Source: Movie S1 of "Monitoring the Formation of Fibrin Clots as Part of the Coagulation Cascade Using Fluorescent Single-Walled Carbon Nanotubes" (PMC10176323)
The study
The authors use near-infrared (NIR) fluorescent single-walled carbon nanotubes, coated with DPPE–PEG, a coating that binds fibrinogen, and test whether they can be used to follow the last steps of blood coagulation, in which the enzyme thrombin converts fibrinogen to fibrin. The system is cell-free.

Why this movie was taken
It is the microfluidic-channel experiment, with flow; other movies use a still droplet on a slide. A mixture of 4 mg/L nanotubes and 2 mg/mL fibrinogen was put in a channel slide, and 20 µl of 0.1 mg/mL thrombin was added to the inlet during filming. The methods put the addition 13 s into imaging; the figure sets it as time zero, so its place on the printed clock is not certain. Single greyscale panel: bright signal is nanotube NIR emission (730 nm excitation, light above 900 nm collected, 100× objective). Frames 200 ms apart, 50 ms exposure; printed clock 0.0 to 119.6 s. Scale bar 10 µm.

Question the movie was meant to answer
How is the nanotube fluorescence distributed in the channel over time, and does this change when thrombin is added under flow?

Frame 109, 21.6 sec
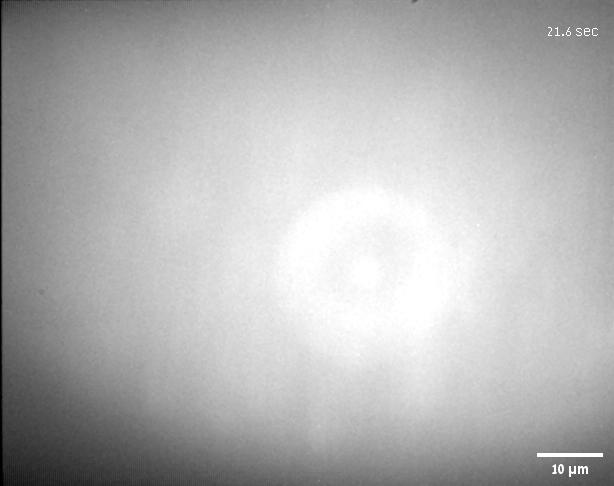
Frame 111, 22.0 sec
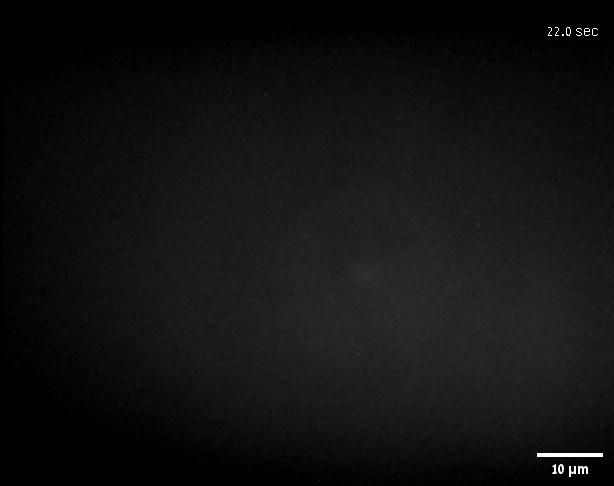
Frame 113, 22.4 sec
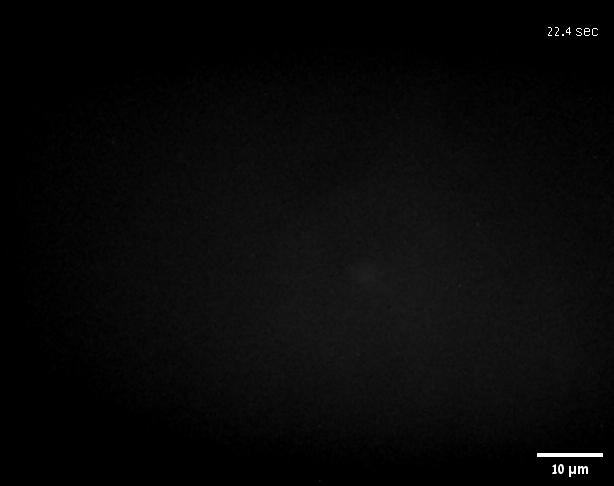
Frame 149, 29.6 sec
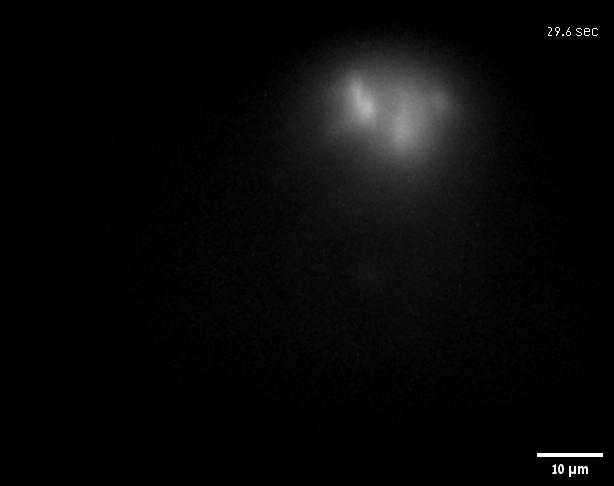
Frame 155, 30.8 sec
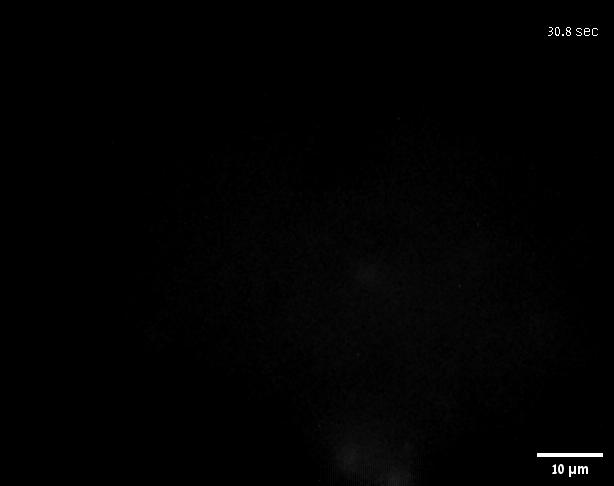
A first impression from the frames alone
The nanotube haze disappears faster and more completely than simple laminar washout should allow, as if a coherent plug or a meniscus passed. Frames: emission peaks at 21.6 s, is down about 30% at 21.8 s (more upstream), and is about a tenth at 22.0 s, with only a short tail. Established knowledge: laminar flow clears the channel centre first and leaves slow layers at the walls, and a high-magnification objective often works close to a wall. The haze also collects light from much of the liquid depth, so a 90% loss in 0.4 s suggests that nearly the whole depth was replaced at once. Inference: tube-bearing liquid may already have been a weak fibrin gel that tore and slid out as a body, or an air bubble or sharp liquid front passed. Gradual depletion of tubes by binding explains this speed poorly.

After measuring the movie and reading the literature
Nanotube glow vanishes in a sudden channel flush
In the single channel movie, the nanotube glow fell to roughly a tenth to a quarter within two frames during a burst of fast flow, most simply because incoming liquid with few nanotubes replaced the old liquid; whether this was faster than ordinary smooth channel flow allows depends on frame timing and a black level that the movie does not fix.

The channel starts full of nanotubes and fibrinogen, glowing as a haze with moving specks. The first reader saw the haze vanish near 22 s and argued that this is too fast for simple washout. The loss is real, in one event of one channel movie. Its cause is untested, because no buffer-only push or brightfield exists.

The field mean goes 194.7, 141.9, 20.7, 12.0 over frames 109-112. Frame 110 is dimmer upstream and obliquely so, by 20-25% across 50 µm. A fixed optical spot keeps its contrast, so the instrument did not fail. But the display hides an unknown black level, and 12-23% rather than a firm tenth may remain at 22.0 s. The residue fades over more than 5 s.

The loss falls in a flow burst: specks smear in frame 109, as at 12.4 s. A burst alone is not enough, since 1 of 2 lost the haze and the other brightened it. The methods give one addition, at 13 s; why there was a second burst is unknown.

Is the speed too great for laminar flow? This cannot be settled. On a uniform clock the laminar model leaves 0.26-0.28 at 22.0 s, and 0.12-0.21 is seen for offsets up to 24, which favours the reader. But speck movement suggests that intervals are uneven, with a short one usually every third frame and slips between. If the one ending at frame 110 is short, the model fits closely (0.75, 0.17, 0.10 against 0.75, 0.15, 0.10). That fit has several free parameters. The steep oblique edge is not explained by a distant inlet.

Was the liquid a gel? In the focal layer, speck spread across the flow was 7.20 px just before the collapse (95% interval 6.94-7.60) against 7.11 before any flow. Just after the first burst it was lower, 6.11, and then recovered. In droplet S2 gelling takes it from 5.84 to 3.46. So the liquid seen in focus was not gelled at the collapse; deeper or upstream gel is untested.

Droplets also dim abruptly at thrombin pipetting in 5 of 5 movies, to 39-63%, including at low fibrinogen. That supports liquid replacement or dilution, though it is shallower and not channel flow. The paper reports no thrombin effect on emission.

Figure 4a shows before and after, Figure 3c later clots; neither shows the transition. The nearest paper opened, PMC7737957, replaces chamber liquid by pipetting. I rate this as ordinary flushing at about 80%, with a bubble at 10%. Its use is as a caution: the darkening in this one movie need not be clotting.

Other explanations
1. Fibrin gel sliding as a plug: about 5%. For: clots appear from about 28 s; the speed on a uniform clock; specks spread less just after the first burst (13.2-15.4 s: 6.11 px, 95% interval 5.77-6.43, against 7.11, 6.95-7.36, before flow). Against: this recovers to 6.94 at 15.6-18.2 s and 7.20 (6.94-7.60) at 19.2-21.4 s, just before the collapse, and widens to 8.7 at two frames. The same test sees real gelling in droplet S2: 5.84 to 3.46 px (3.30-3.58). It covers only the focal layer, and an upstream or deeper gel is untested.
2. Bubble or meniscus: about 10%. For: a steep oblique front and the speed. Against: no dark rim, fixed spot undisturbed, smooth tail. A fast bubble would blur in 50 ms, so it is not excluded.
3. Camera, lamp or display alone: <1%, though the black offset exaggerates the depth of loss.
4. Quenching or binding depletion: about 2%. Too fast; no thrombin effect on emission reported.
5. Focus jump: about 2%. Widefield haze should change little (established knowledge); a pressure-lifted floor is not tested.

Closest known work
Nearest opened: PMC7737957 (passages), thin flow cell in which 10 µl pipetted at the inlet replaces the chamber liquid under laminar flow (Re about 3 at 30 mm/s). Same: pipetted exchange in a small channel. Different: no fibrin or nanotubes, and no sub-second washout curve in what I read. Left as new: one unreported instance of such a flush, with its timing, in a clotting movie. 
PMC10329172 (passages): simulated laminar flow in an Ibidi µ-slide at different heights; pressure-driven, no clotting. 
PMC10176323 (source, opened): same movie, reports clots only. 
PMC6628308 (opened, search terms not found). 
PMC6822297, PMC2714461: search results only, not opened. 
Searches for fibrin gel sliding or fragments in channels gave no matching title or opening.

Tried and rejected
My first draft assumed every third interval is short and so 110 is short; the recount shows the phase slips, so the laminar fit no longer settles the speed. Power-law tail fit degenerated (zero level unknown), so no exponent is claimed. Correlation width split by interval class was inconsistent and replaced by the version with resampling and a positive control. Front speed from gradient and rate of loss, about 0.6 mm/s (my arithmetic), mixes depth layers and is not used. Clots afterwards move about 65 px (10 µm) per frame: slow flow had resumed.

